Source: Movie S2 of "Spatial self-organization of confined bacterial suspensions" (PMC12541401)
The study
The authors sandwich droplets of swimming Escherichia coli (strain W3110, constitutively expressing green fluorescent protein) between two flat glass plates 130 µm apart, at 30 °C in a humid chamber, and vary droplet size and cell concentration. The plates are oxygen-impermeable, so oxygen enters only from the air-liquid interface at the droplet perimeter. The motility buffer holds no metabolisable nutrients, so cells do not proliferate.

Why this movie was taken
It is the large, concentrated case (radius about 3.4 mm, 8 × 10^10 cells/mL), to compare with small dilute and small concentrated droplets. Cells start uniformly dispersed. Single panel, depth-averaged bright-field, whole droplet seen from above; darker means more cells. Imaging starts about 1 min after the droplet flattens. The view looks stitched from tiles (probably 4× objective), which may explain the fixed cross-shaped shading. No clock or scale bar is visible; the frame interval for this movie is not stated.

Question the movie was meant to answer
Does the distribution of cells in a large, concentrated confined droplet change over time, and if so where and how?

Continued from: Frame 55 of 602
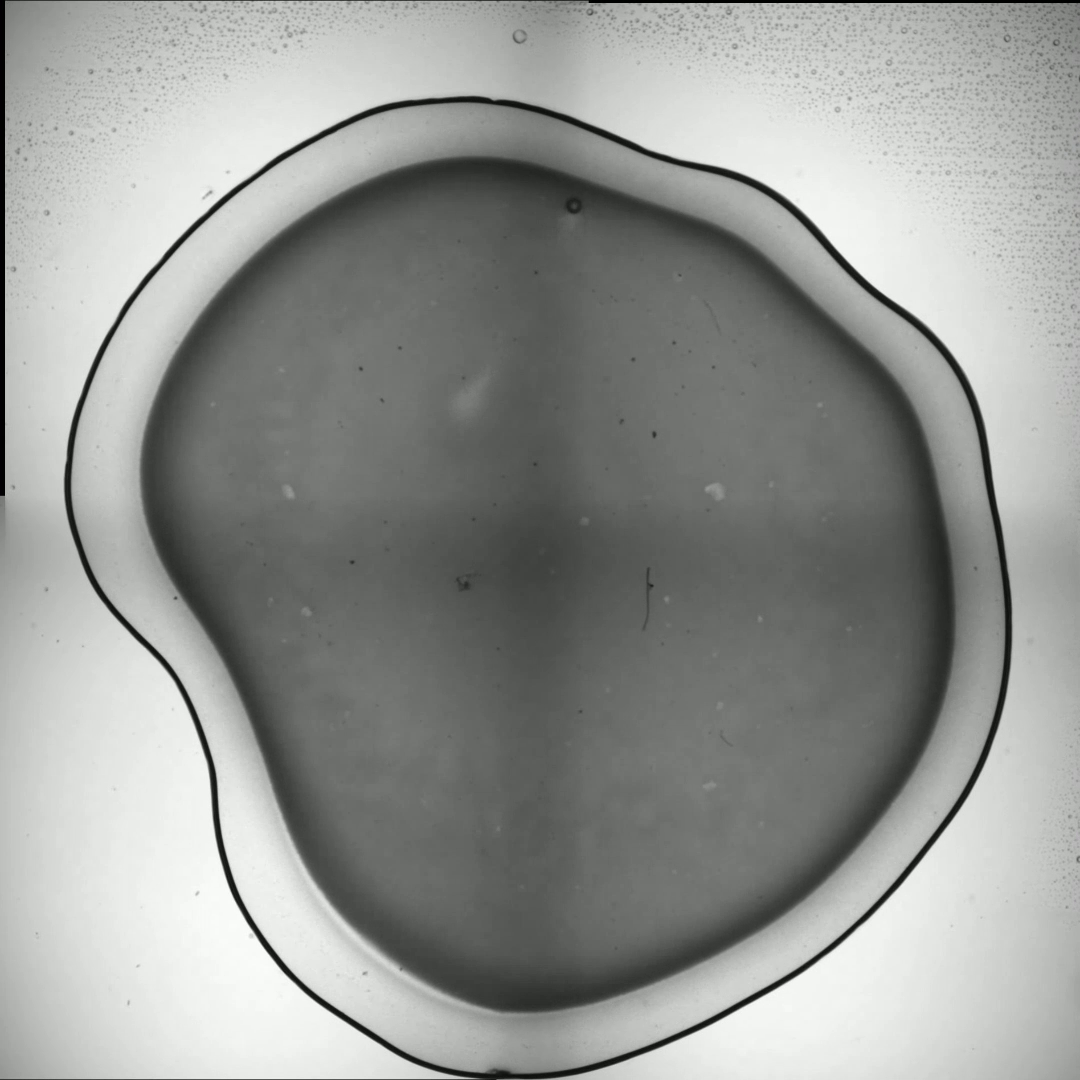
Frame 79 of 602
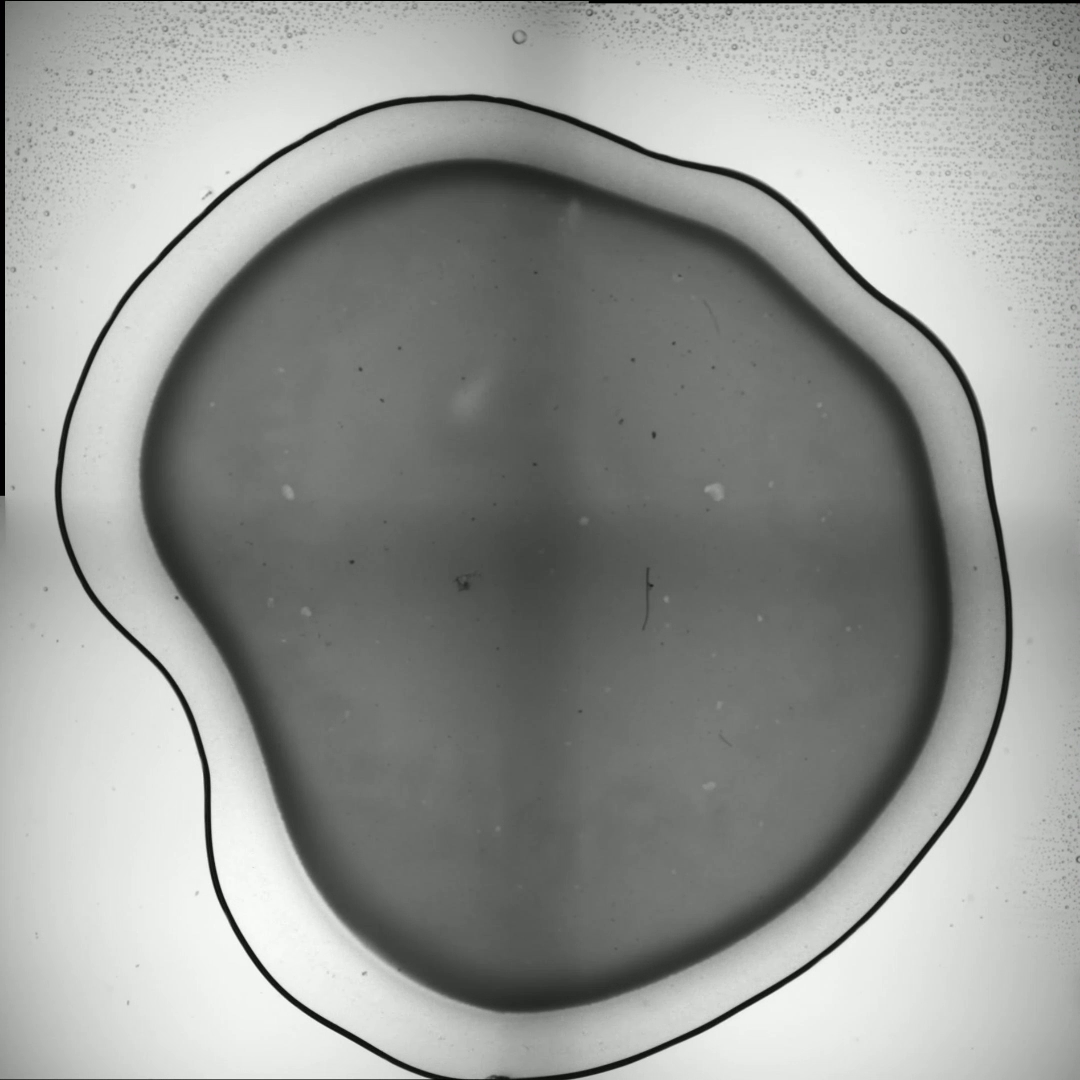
The cells are still accumulating just inside the oxygen front, where the belt has become denser and marginally narrower, while the rim goes on clearing slowly. The border receded about 20 µm at the top and right. It stayed nearly still at the lower left, where the droplet edge spread more than 0.1 mm, so the rim now spans roughly 0.4-0.7 mm. The belt is probably gaining from the remaining rim swimmers and from cells revived at its outer face that swim inward and stop again. At the lower left, outward liquid flow may offset that recession. The pale line on the belt's lower-left face has almost faded and the border there looks slightly softer, perhaps because some cells now cross it in both directions.

The bubble shrank ever faster and disappeared about midway through the interval, as expected when surface tension drives gas into solution. It left a small cell-poor streak on the belt's inner flank, which stays open after the gas source is gone. Cells at that depth therefore probably move little, like those around the older, fading wake. Whether oxygen or displacement made the streak remains unresolved.

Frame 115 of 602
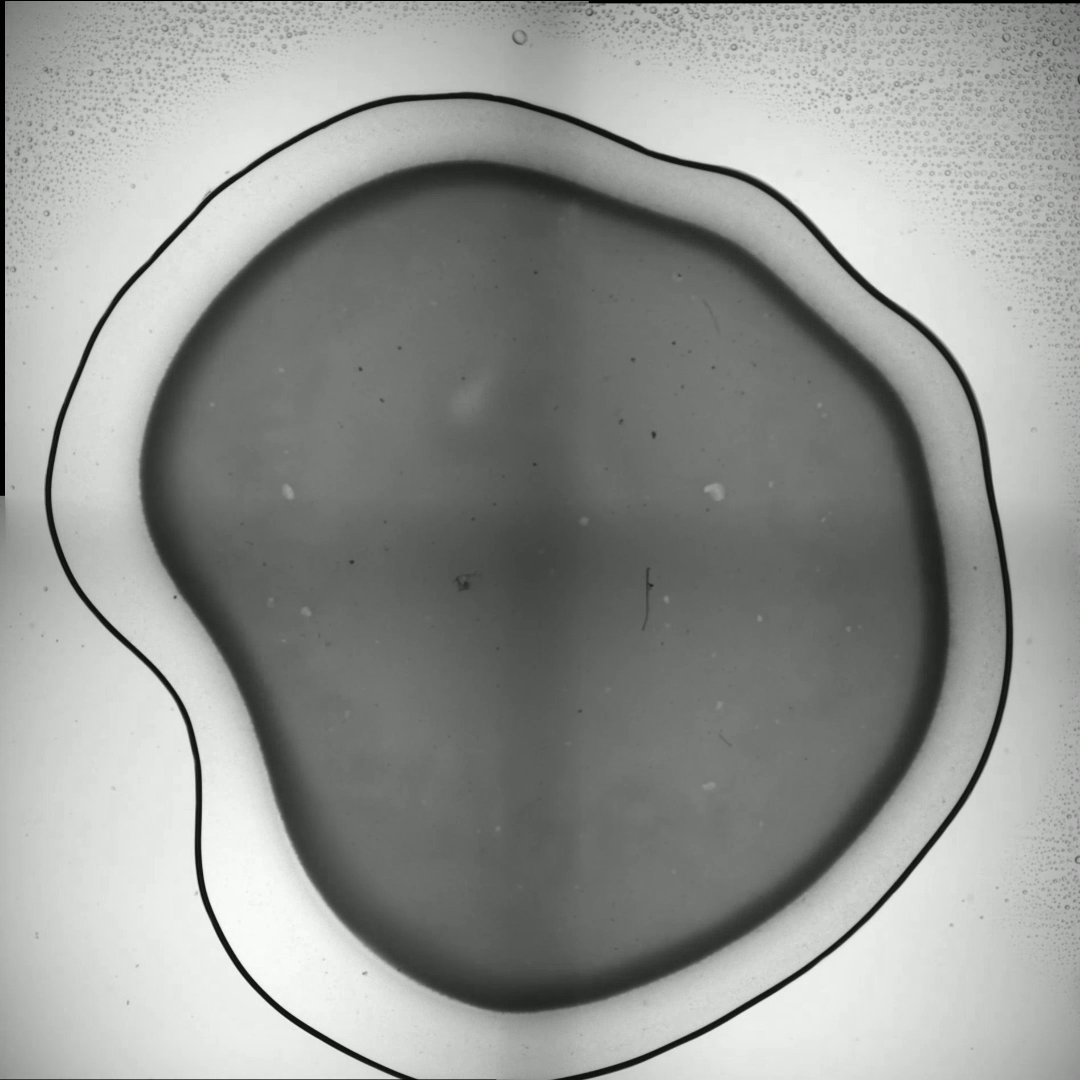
The cells continue to move from the rim into the belt inside the oxygen front. The rim is still clearing: about two-thirds to three-quarters of the paling it will show on the right has happened. The front is slowing but has not stalled. The border receded about 25-30 µm at the top and right and stayed put on the left while the edge spread roughly 40-120 µm, leaving a rim about 0.43-0.8 mm wide. Fewer swimmers remain to respire in the rim, so oxygen reach probably changes more slowly. The belt is darker and, because its outer face recedes faster than its inner flank advances, slightly narrower, about 0.2 mm at half depth.

The cell-poor streak left by the bubble has mostly filled as the belt thickened across it, whereas the older wake deep inside remains open. This corrects my claim that cells at the streak's depth barely move: those on the belt's inner flank probably still disperse before stopping, while deeper, oxygen-starved cells hardly mix sideways.

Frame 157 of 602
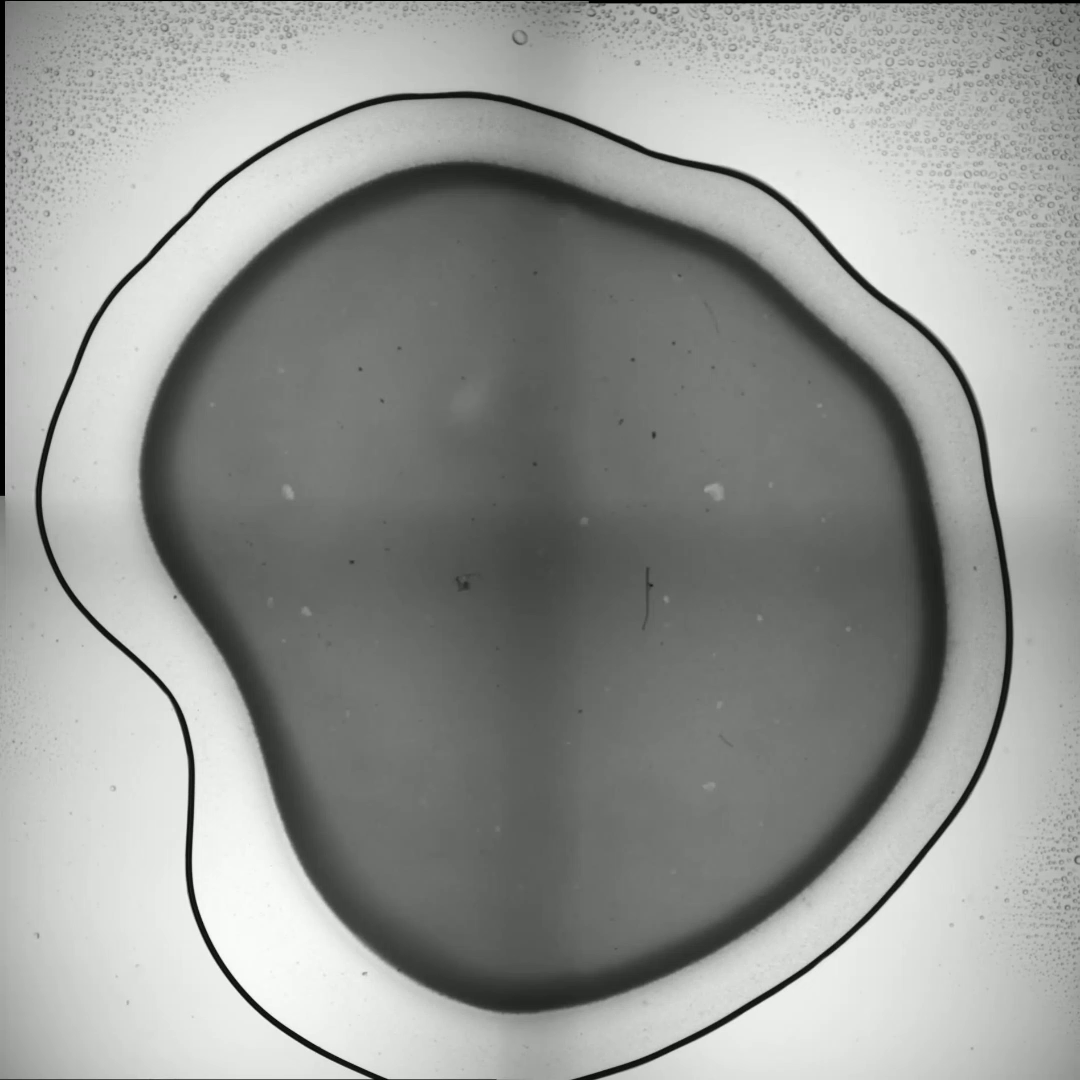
The cells are still redistributing across the oxygen front, though more slowly. On the right and at the top the rim clears by a further 4-6% in brightness, and the belt reaches its greatest density. The border receded about 15-25 µm at the top and right and stayed fixed on the left, where the droplet edge spread some 40 µm, and over 0.1 mm at the lower left. The rim now spans roughly 0.45-0.9 mm, so the border no longer keeps one set distance from air. Probably oxygen reaching the belt's outer face is consumed within a thin layer of crowded cells. Where the air retreats, that supply should weaken, leaving cells too inactive to follow the edge outward. Outward liquid flow may also contribute.

Deep inside, the old bubble wake has faded to under a third of its first contrast but is still elongated, with no obvious widening. Slow dispersal by Brownian motion or weak residual swimming could contribute, but fading without spreading also fits the interior's general paling or filling through the depth; the frames cannot separate them. The bubble's later streak, on the belt's inner flank, is now essentially gone, consistent with faster mixing there.

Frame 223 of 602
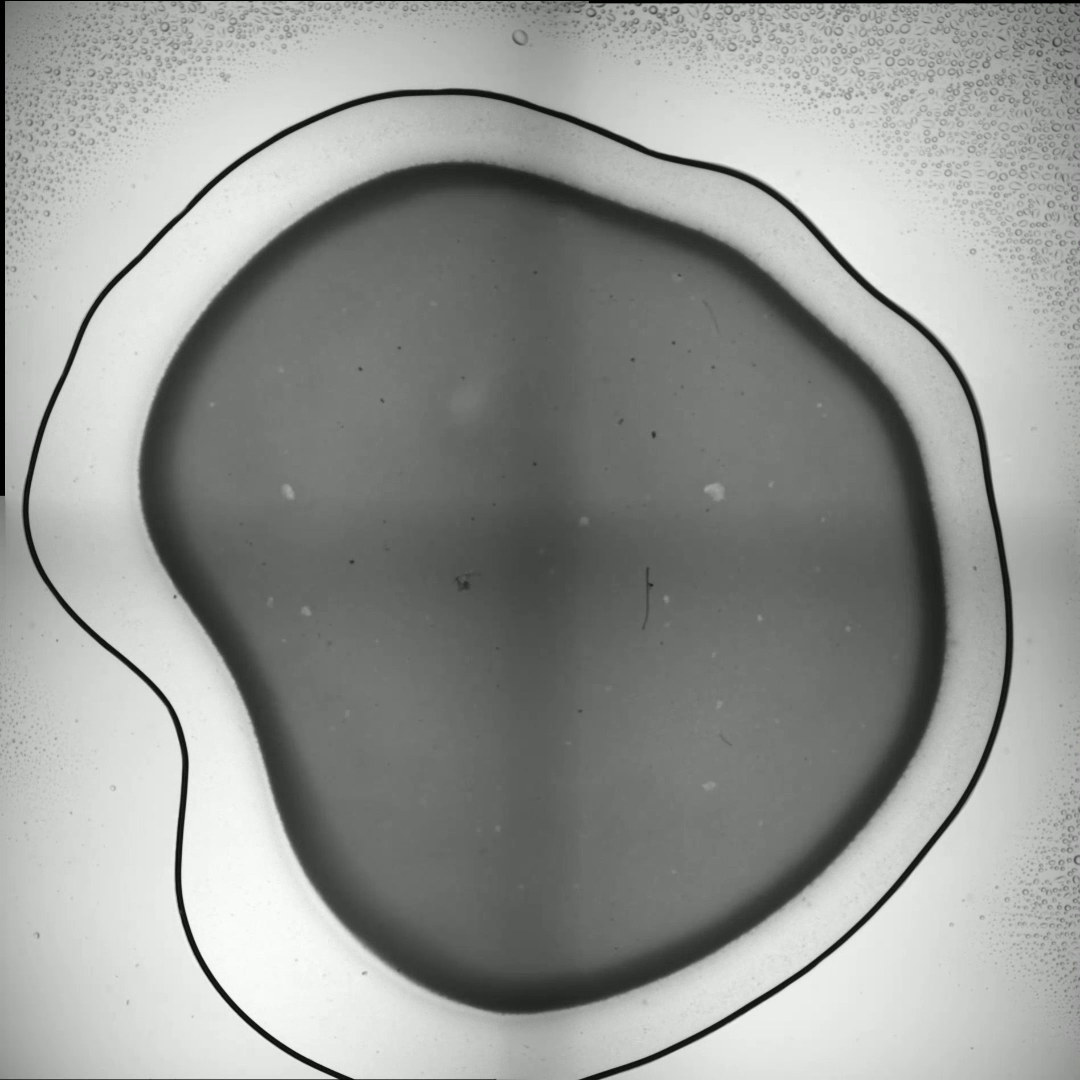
The cells are now close to a steady pattern: a sparse aerated rim, a dense belt and an even interior. The rim has brightened about 4-7% more on the right and top, completing over nine-tenths of its clearing. The border moved less than 10 µm. Cells entering and leaving the belt therefore probably begin to balance, with only a thin, oxygen-fed outer layer still swimming.

At the left and lower left the edge spread another 70-100 µm while the border held, leaving a rim of up to 1 mm there but about 0.46 mm on the right. Along the lower-left face, where the air is farthest, a thin, faint pale line has reappeared about 60 µm outside the belt. It may mark an oxygen limit now lying ahead of the old border. Rim width therefore no longer reports oxygen reach alone.

Condensate beads beyond the droplet have grown, whereas a zone around it stays nearly free of them, so the salty buffer is probably taking up water vapour. Water added at the perimeter could widen the rim without carrying the belt outward, weakening my suggestion of outward flow there.

The old bubble wake is fainter but still visible, consistent with very slow mixing deep inside.

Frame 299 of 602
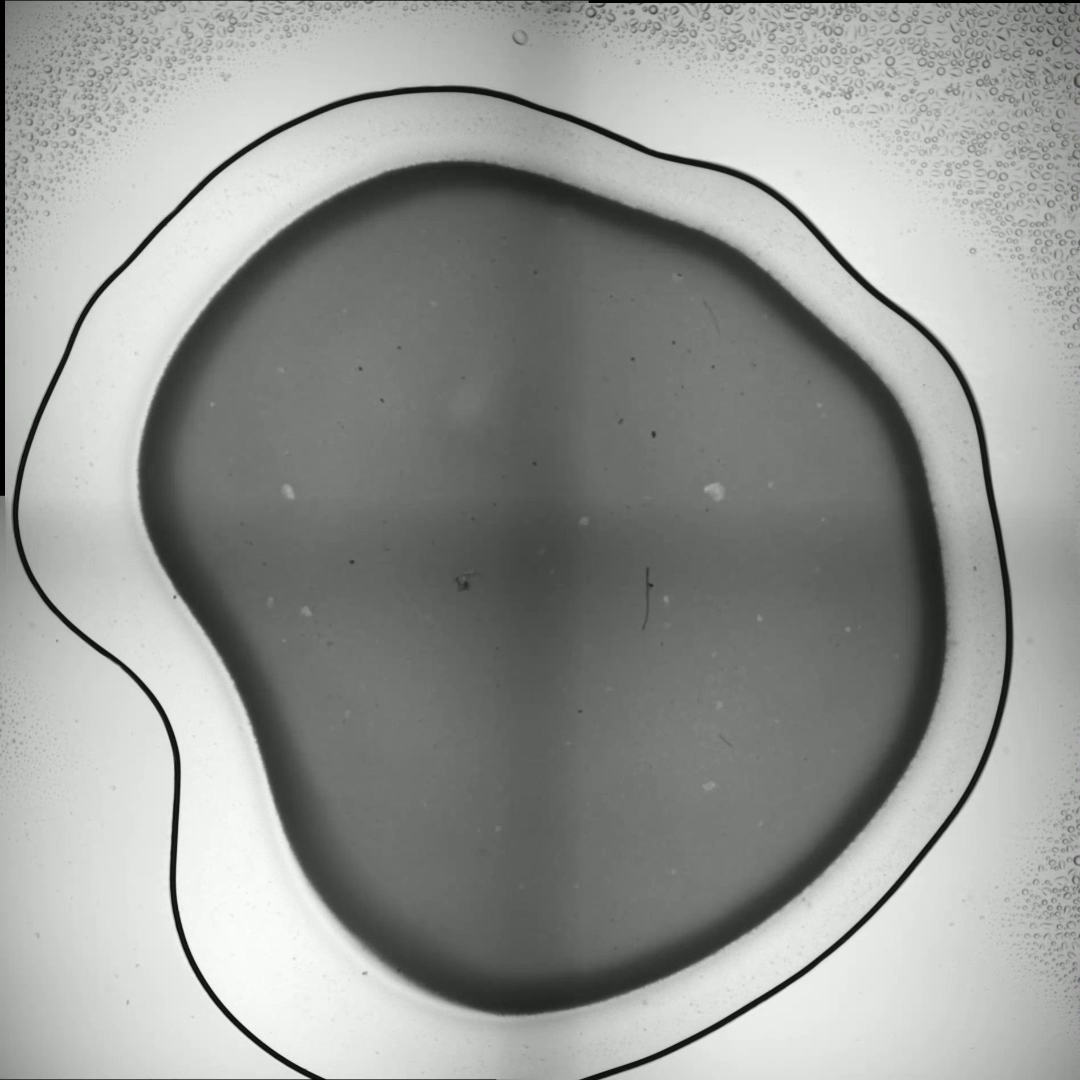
The cells hold their nearly steady pattern, but the finer layering at the oxygen front is spreading along the faces from which the air has retreated most. Along the lower-left face the thin cell-poor line has moved to about 50-100 µm outside the belt, with a faint, slightly denser band just beyond it, and a similar line has begun to show at the upper left. On the right, the front shows no clear counterpart. Probably the longer path from the air has moved the oxygen limit outward, so rim swimmers now slow or stop before reaching the old belt. Aerotactic gathering at a preferred oxygen level is an alternative for the faint band.

The belt's border has scarcely moved, while the left edge spread another 60-70 µm, widening the rim to about 1.1 mm at its broadest, at the lower left. The belt's outer cells therefore do not follow the edge, as expected if most are oxygen-starved. The rim itself clears only slightly more. The old bubble wake is fainter still.

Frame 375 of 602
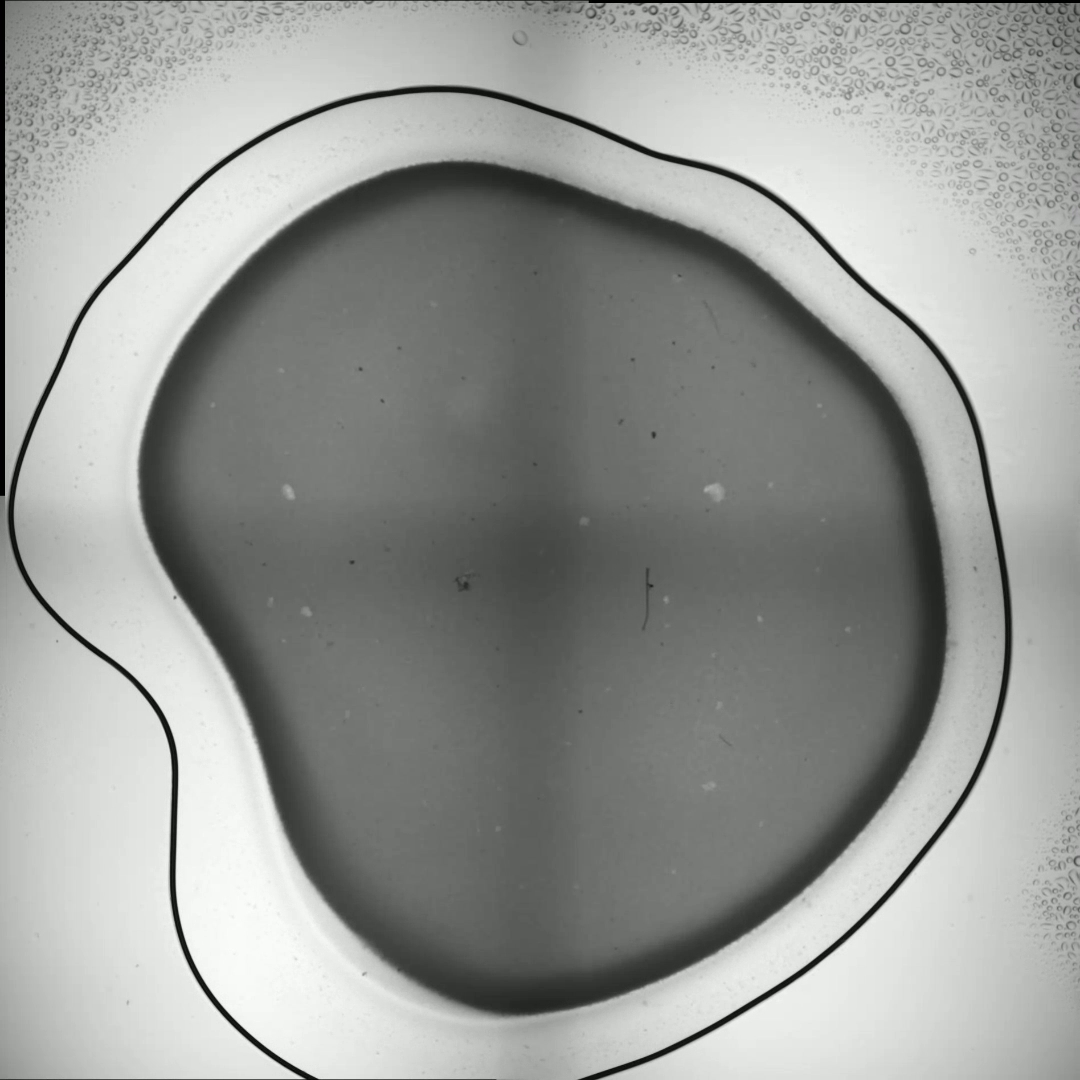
The cells of the belt and interior remain nearly fixed, but the oxygen limit is probably moving outward ahead of them where the air is farthest away. Along the lower-left face the cell-poor line has advanced by a further 30-70 µm, to about 85-170 µm from the belt, and a faintly grey strip has opened between line and belt. Cells in that strip were presumably rim swimmers, or cells leaking from the belt, that stopped once oxygen no longer reached them. The faint denser band just outside the line, also visible along the upper left, may be swimmers gathering or slowing, though aerotaxis remains possible. The right side still lacks a clear counterpart.

The droplet edge spread only another 30 µm at the left and about 10 µm at the lower left, so the line moved farther than the air retreated. The rim is about 1.1 mm wide at its broadest and about 0.46 mm on the right, and has stopped clearing.

Condensate has retreated farther from the droplet, fitting continued vapour uptake by the buffer. Deep inside, the old wake is barely detectable.

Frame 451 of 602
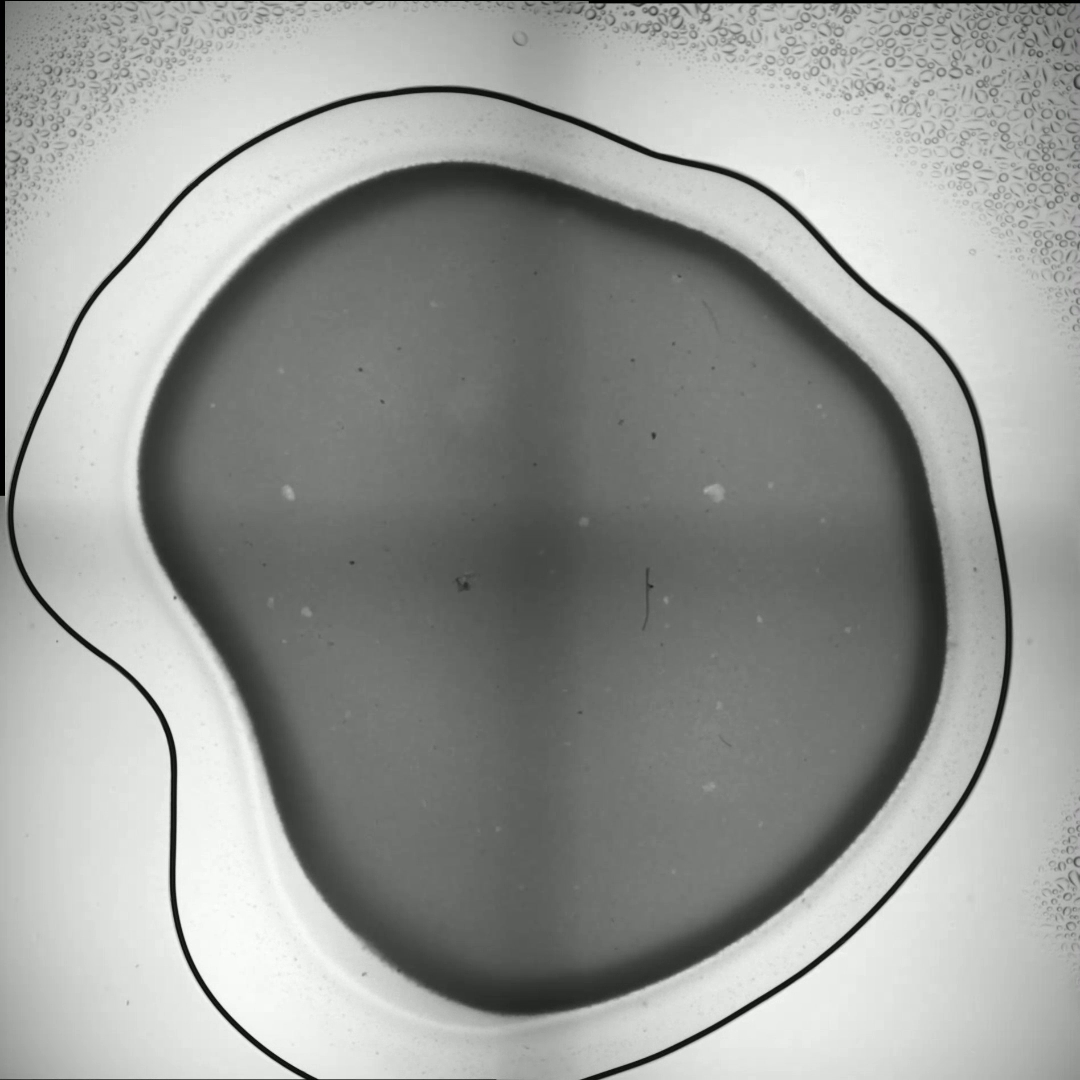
The cells of the belt and interior stay almost fixed, while the layer just outside the old oxygen front continues to change. The droplet has nearly stopped spreading, even on the left, and the belt's border has moved no more than about 10 µm. Yet along the lower-left face the cell-poor line lies another 70-80 µm farther out, up to 0.25 mm from the belt, and the greyer strip between them has broadened. The line also strengthens at the upper left, about 50 µm out, and a thin counterpart now hugs the belt at the lower right, some 35 µm from it.

Because this happened with the air edge almost stationary, a longer oxygen path no longer suffices as an immediate cause, and its appearance on the right shows that local spreading is not required. Rim swimmers may be adjusting slowly to the earlier spreading, or cells escaping the belt may be respiring and pushing the oxygen limit outward. Aerotactic gathering remains possible.

Condensate has retreated slightly more, so vapour uptake probably continues, but more weakly as the buffer dilutes. The deep wake is practically gone.

